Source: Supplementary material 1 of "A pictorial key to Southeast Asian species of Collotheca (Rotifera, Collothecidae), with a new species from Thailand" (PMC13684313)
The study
The authors collected water plants from an artificial pond in Bangkok, examined the attached rotifers alive, and described a new species, Collotheca laddae, from the external form of adult females. They also made an illustrated key to the genus for the region.

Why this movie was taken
It shows the new species alive, because these rotifers contract when preserved and must be identified live. A plant fragment with attached animals lies in pond water under a raised coverslip, filmed in colour on a compound light microscope. No stain or marker is mentioned. Collotheca has a cup- or funnel-shaped anterior end (infundibulum) with a margin bearing setae, then a trunk, then a foot that attaches to the plant. The first frame is a low-magnification view with the species name printed on it; the last is a closer view, so the file seems to join several shots. Measured females were 290–620 µm long. No clock or scale bar is visible in the two frames seen, and the frame interval is not stated.

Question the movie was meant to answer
What does the living, expanded animal look like, and what, if anything, do its infundibulum and setae do?

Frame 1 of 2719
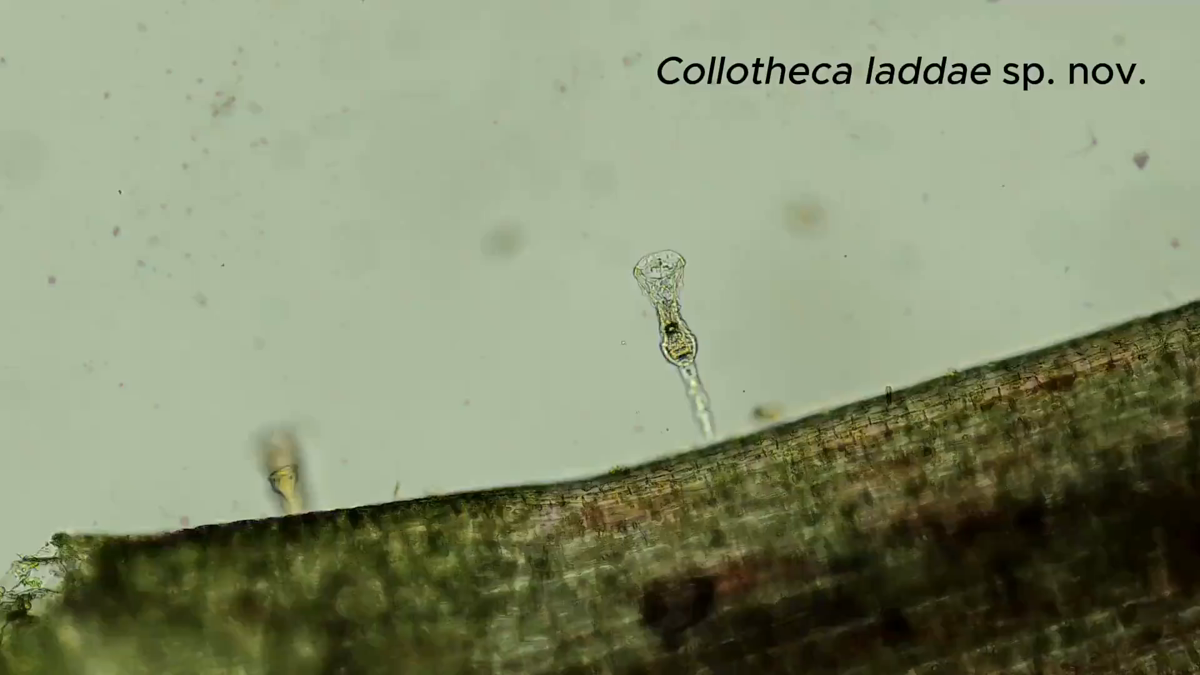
The animal is a sessile predatory rotifer, anchored by its foot to a plant and holding its funnel-shaped infundibulum open in the water. In other Collotheca, the adult does not rely on the wheel-like ciliary crown of most rotifers; the infundibulum works as a trap, its long setae forming a fence around the mouth of the funnel. When prey wanders in, the rim closes and the prey is pushed down to a crop-like chamber (proventriculus) and on to grasping jaws. Muscles along the body pull the whole animal down toward the plant when it is disturbed, which is why fixation ruins its shape and it must be seen alive. The movie should show the open posture and whether the funnel or setae act.

Here the central rotifer is extended and apparently undisturbed: its funnel flares into the water, a narrow neck leads to a swollen trunk, and a slender foot reaches the plant's surface. Dark and yellowish material inside the trunk is probably gut contents, suggesting it has fed, though an egg or gland could contribute. The setae cannot be resolved at this magnification. A second stalked, yellowish organism near the torn end of the plant is too defocused to identify. One frame cannot show capture or beating.

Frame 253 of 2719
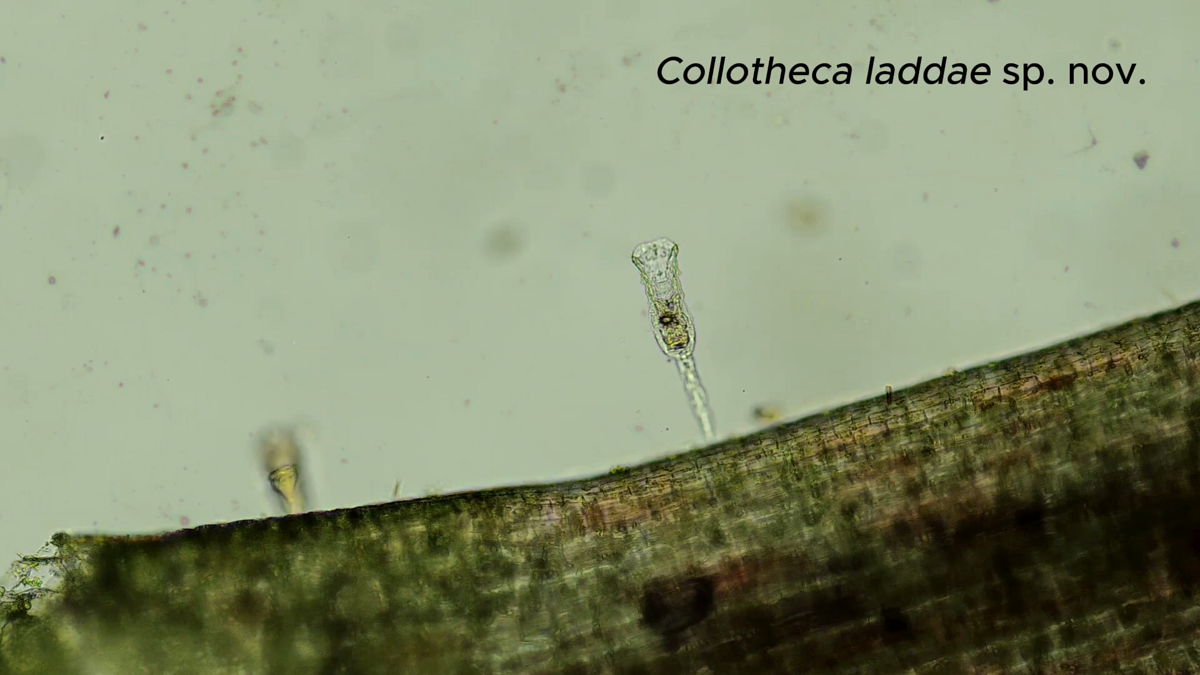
The rotifer stretches further from the plant by extending its foot, and changes the shape of its front half while staying anchored. The foot lengthens by roughly 15%, lifting trunk and funnel together, so the distance from the base of the trunk to the rim hardly changes. Meanwhile the constriction below the infundibulum fills out until funnel and trunk form almost one continuous tube, and the funnel's rim becomes narrower. The rim and neck change mostly in the first half of the interval, but the foot keeps extending, more slowly, to its end. The narrow neck noted earlier was therefore partly a posture, not a fixed waist.

Rotifers have a fluid-filled body cavity that acts as a hydrostatic skeleton. Relaxing longitudinal muscles in the foot probably let it lengthen, while fluid moved forward could have widened the neck. The narrower rim could be a partial closing of the trap or the funnel turning relative to the viewer. No prey is visible entering it, so this is not evidence of capture. The dark gut material rises with the trunk, with no clear passage along the gut.

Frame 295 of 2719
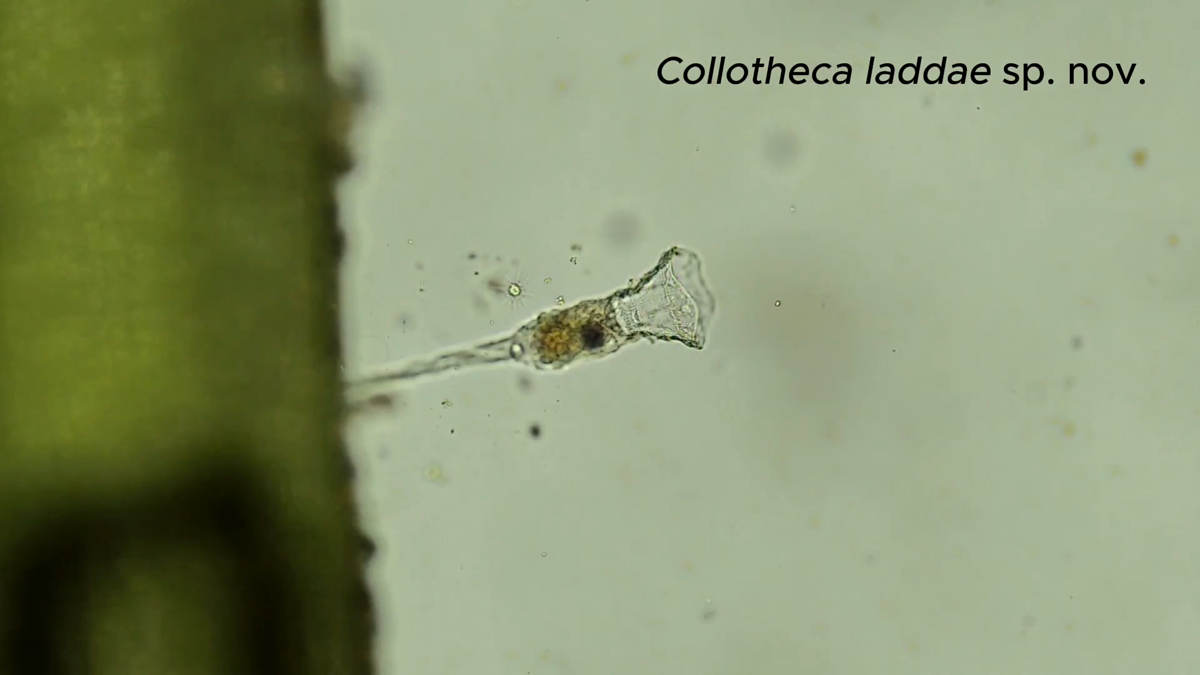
The movie cuts by dissolve to another shot, so the apparent turn and re-flaring are not behaviour. The first rotifer holds its slender posture until it fades. The rotifer now shown, perhaps a different individual, holds its trap open: a thin-walled infundibulum flares widely from a narrower neck, aimed away from the plant to which its long foot leads. It barely changes once visible, and no prey enters.

A wide transparent mouth would expose a large capture area without the animal having to leave its anchorage. The trunk behind it is packed with yellow-brown material and one dark, rounded mass, probably food at different stages of digestion, so this animal has likely fed. Small particles hang around the trunk and foot. Many Collotheca secrete a clear gelatinous tube, and such a tube could be holding them, but its edge cannot be seen. The setae remain unresolved, so their action is still untested.

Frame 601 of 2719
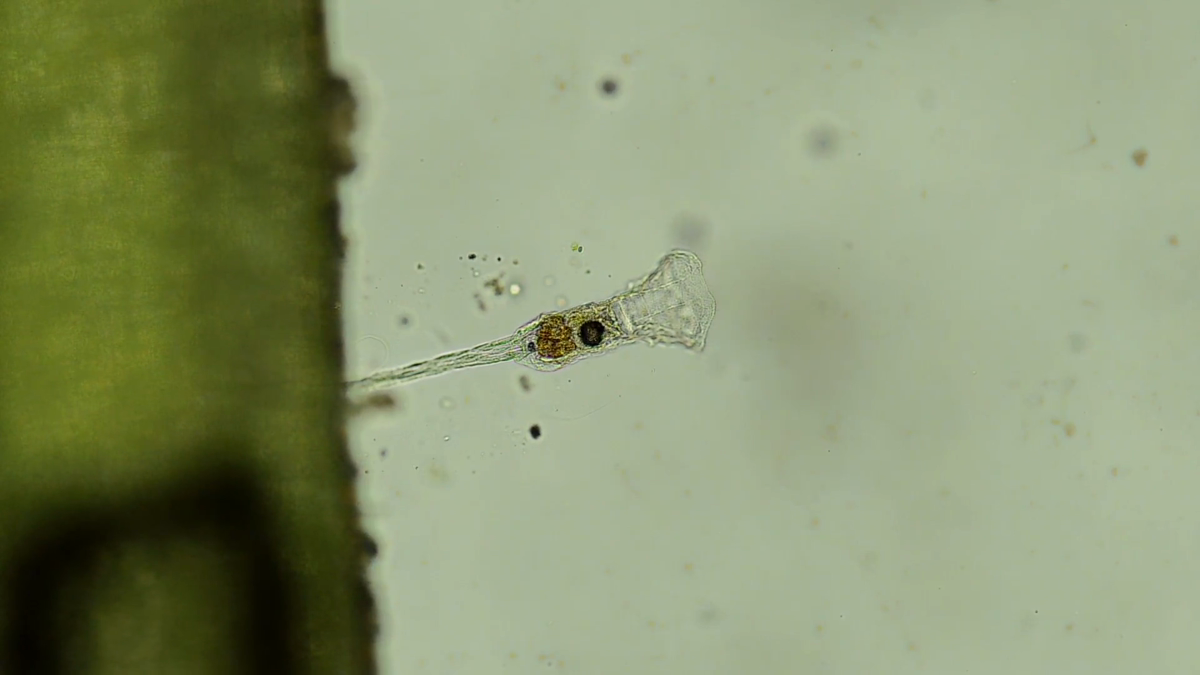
The rotifer keeps its trap set: the infundibulum stays flared, the neck and foot hold their length, and the animal neither contracts nor closes on anything. Its apparent softening and sharpening come from refocusing, which reveals more anatomy. Fine lengthwise lines run along the foot, some perhaps the retractor muscles that would pull the animal to the plant, though cuticle folds could look similar. A distinct band crosses the base of the funnel, probably where it narrows toward the gut.

In the trunk, the granular brown mass and the dark, sharply bounded sphere ahead of it stay in place, so no gut transport is evident. The sphere could be a recently swallowed item, but an inclusion is also possible.

Blurred bodies drift through the water, some past the rim at another depth, without a response. The specks beside the trunk stay put, which fits a gelatinous tube, but so do specks farther away, so they may simply be stuck to the glass. The setae remain unresolved.

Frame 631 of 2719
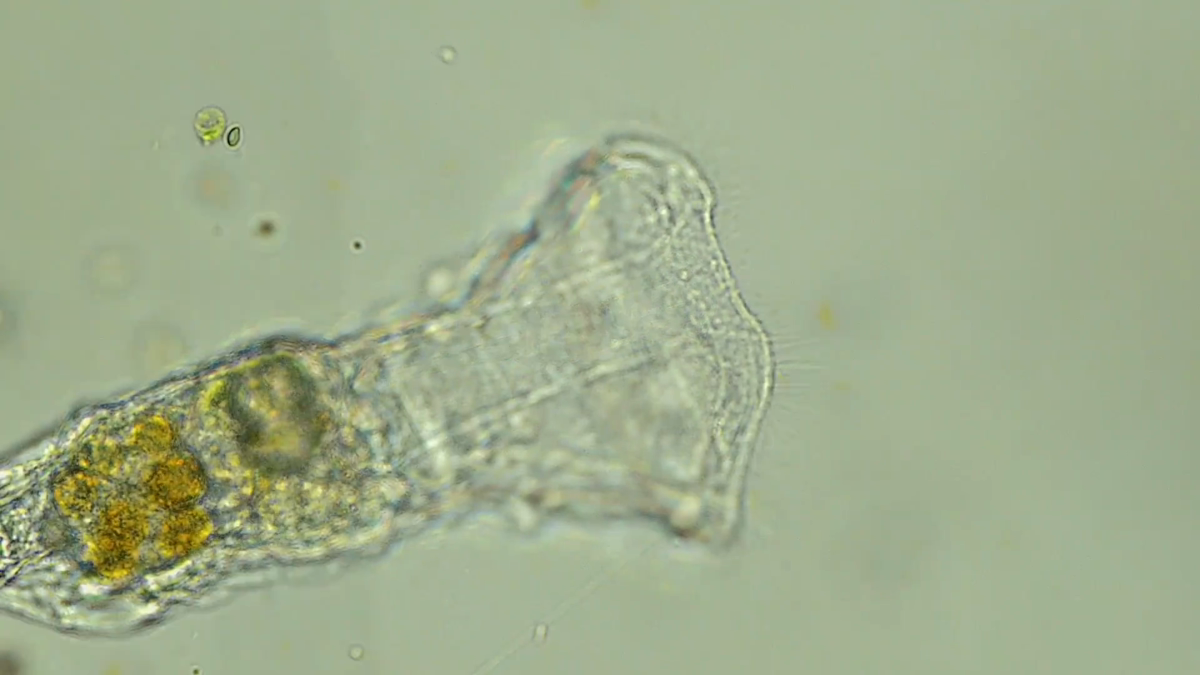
The movie dissolves to a much closer view, so the apparent growth is not behaviour, and the rotifer, probably the same individual, keeps its trap open without visibly contracting or catching anything. Its setae can now be seen: fine, straight hairs project from the thin, gently lobed rim, clearest where the rim bulges outward. In other Collotheca, such setae help to guide and confine prey at the funnel (PMC3713350). The shot has only just appeared, so whether they move cannot be judged yet. Thin lengthwise lines in the funnel wall may be muscle strands that could reshape it, or simply folds.

The brown trunk mass resolves into several rounded, granular clumps. These may be packets of food being digested, or stomach cells loaded with pigmented digestion products. The body ahead of them now has a pale, mottled interior, so its earlier solid darkness was probably partly optical; a food-filled chamber or a swallowed item fits, but neither is proven. A round green cell, probably an alga, lies outside the funnel, uncaptured.

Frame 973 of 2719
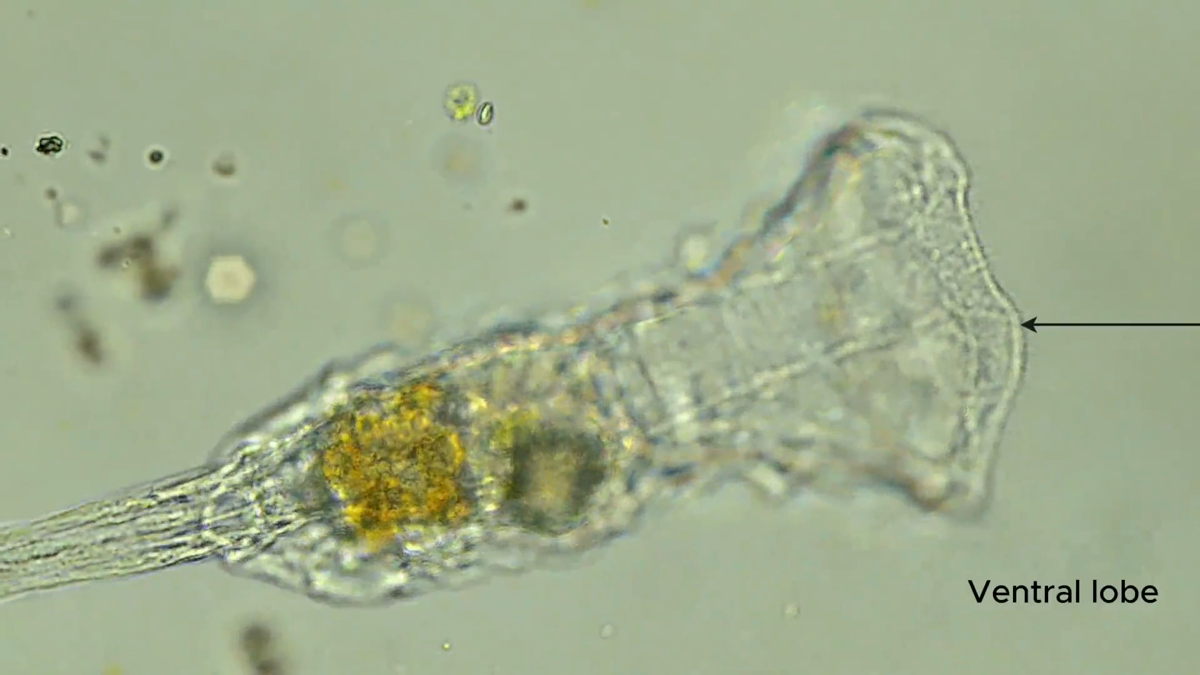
The rotifer keeps its trap open with its setae in motion. Along the bulging rim, which the authors label first for its beating setae and then as the ventral lobe, the fine hairs take up different positions from one image to the next, while the rim behind them and a fixed speck beyond hold still. The images are too far apart to give a stroke or a rate. The few free specks suggest that water circulates around the funnel: those beside it move toward the rim from both flanks, and the clearest ones ahead of the mouth travel away. The setae probably drive this flow; in other Collotheca, beating cilia make a current that helps to guide prey (PMC3713350). Nothing is captured here.

Meanwhile the dark body ahead of the brown mass moves from one side of the trunk toward the other, early in the interval, then stays there. The body outline hardly changes, so this probably reflects squeezing of the food-filled proventriculus or stomach. It favours a mobile item over a fixed inclusion, but the item does not pass backward into the brown mass. Lengthwise strands show where the foot joins the trunk, consistent with retractor muscles, but the animal does not contract.

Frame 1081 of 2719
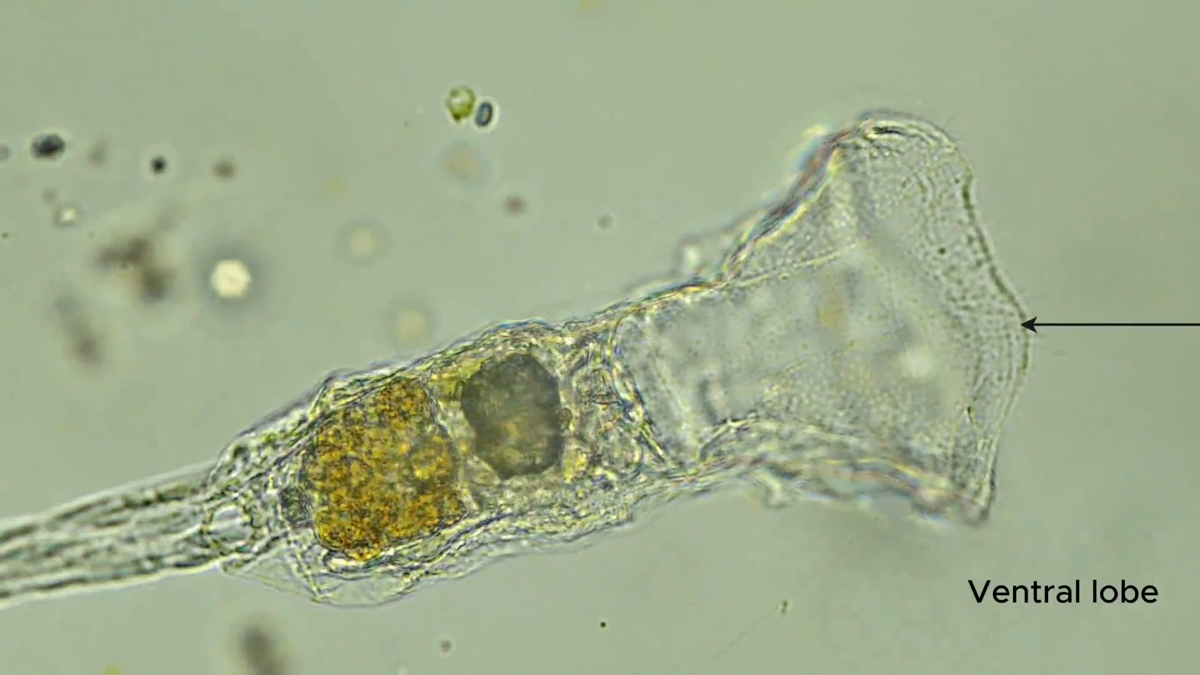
The rotifer keeps its trap open while its foregut pushes the dark body back across the trunk. After a short pause the body moves steadily toward the opposite side, changing from rounded to more angular, while the brown mass behind it stays in place. The trunk wall it leaves draws inward, so muscles of the gut or body wall are probably squeezing a soft, food-filled proventriculus and churning its contents. A slight roll of the trunk could add to the shift, but the rim and ventral lobe hold their orientation. The return suggests back-and-forth mixing, still without visible passage into the brown mass.

Refocusing reveals fine dots across the funnel wall, perhaps texture of its thin integument, and a clear, round vesicle where trunk meets foot, possibly a bladder or gland. No prey enters, and no setal stroke can be followed.

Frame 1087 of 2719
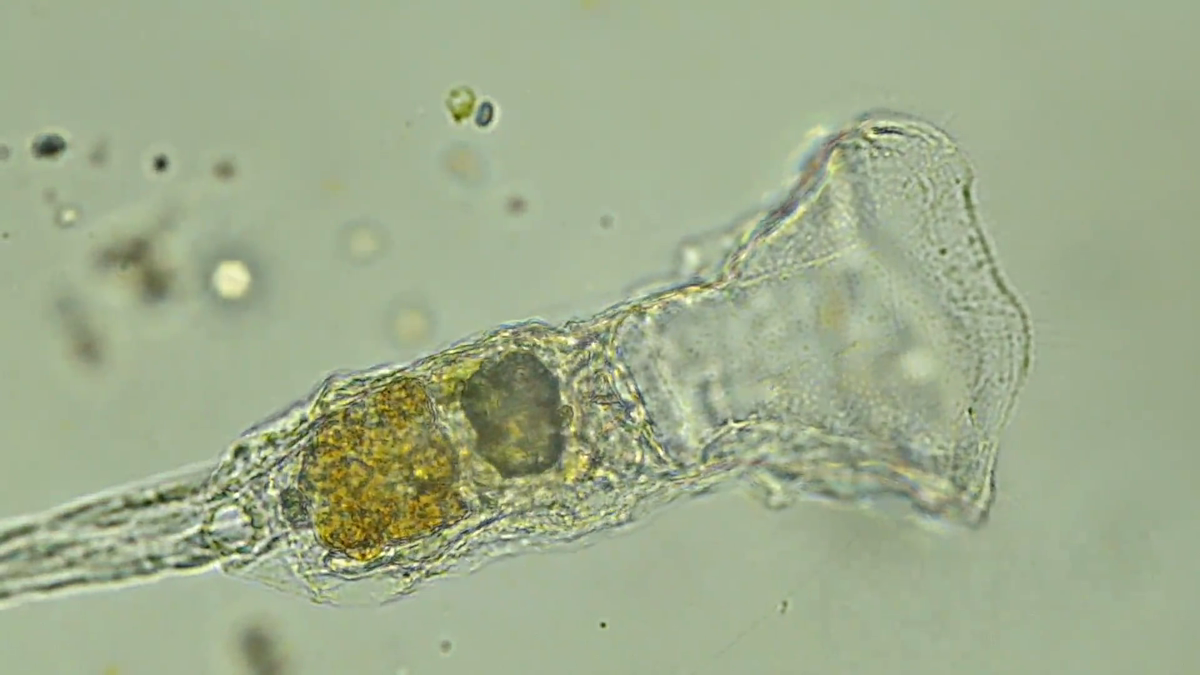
The rotifer holds its trap open, and nothing in its behaviour changes over these six frames. The funnel, trunk and foot keep their shape, and no prey enters. The dark body in the foregut stays on the side it had reached, still angular, with at most a slight change in outline, so this interval neither adds to nor weakens the idea of back-and-forth mixing.

With the authors' label gone, the ventral lobe shows as a smooth, rounded bulge of the rim, its edge backed by several fine lines running parallel to the margin. These may be thickenings or folds that stiffen a very thin wall, or muscle strands that could draw the rim closed; the frames cannot separate these. A few faint setae project straight out from the lobe, too weakly seen to show any stroke.

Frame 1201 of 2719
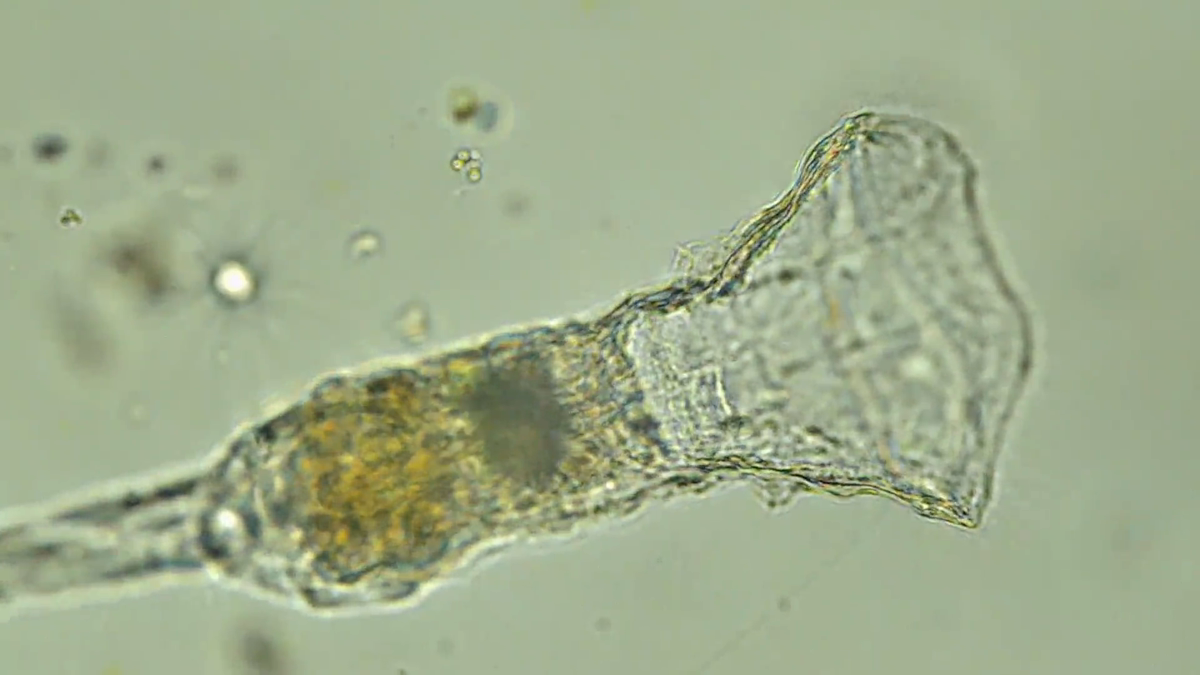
The rotifer keeps its trap open and still. The funnel, trunk and foot hold their outline, nothing is captured, and the dark foregut body stays where it was, so the back-and-forth squeezing seen earlier has paused. The dark body and brown mass blur only because the focus moves to another depth, which shows more of the funnel's construction.

Straight strands now run lengthwise through the funnel wall toward the rim, with fainter ones crossing them. Muscle staining in related collothecids has shown lengthwise and ring-like fibres, so these are probably muscles that could shorten the funnel or narrow its mouth; their straightness makes simple wrinkles less likely, but no contraction tests this. The band at the funnel's base resolves into a pleated zone, perhaps the folded entrance to the gut. Small wrinkled bumps on both sides of the funnel's base could be loose integument or sensory antennae.

Beside the trunk, a sphere with fine radiating spines, perhaps a heliozoan or spiny alga, stays put. No setal stroke is visible.

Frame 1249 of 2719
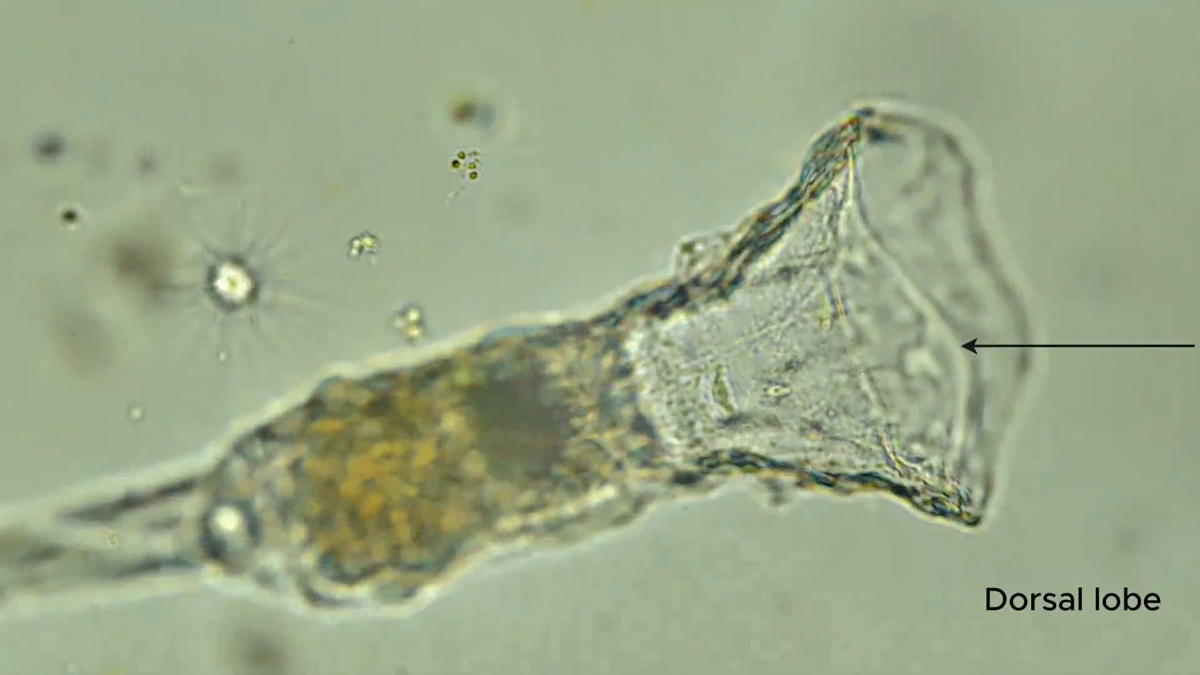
The rotifer keeps its trap open without visible movement, while a change of focus shows that its mouth is built from lobes at different depths. The authors' arrow marks the dorsal lobe: its pale, gently angled edge sharpens inside the outer rim, previously identified as the ventral lobe, as that rim blurs. The two edges converge at the funnel's pointed side corners, so we are looking through two opposing walls. The dorsal edge appears set back, though tilt could exaggerate this. Such flexible lobes could fold toward each other to shut prey in, but neither does so here.

This corrects my last note: at least one line crossing the lengthwise strands was this lobe's free edge, not ring muscle.

The pleats at the funnel's base give way to a finely dotted wall, with two small bodies, perhaps algae, inside the funnel or on its surface. The dark foregut body stays put, and no setal stroke can be seen. The nearby sphere's long, fine spines make a heliozoan more plausible.

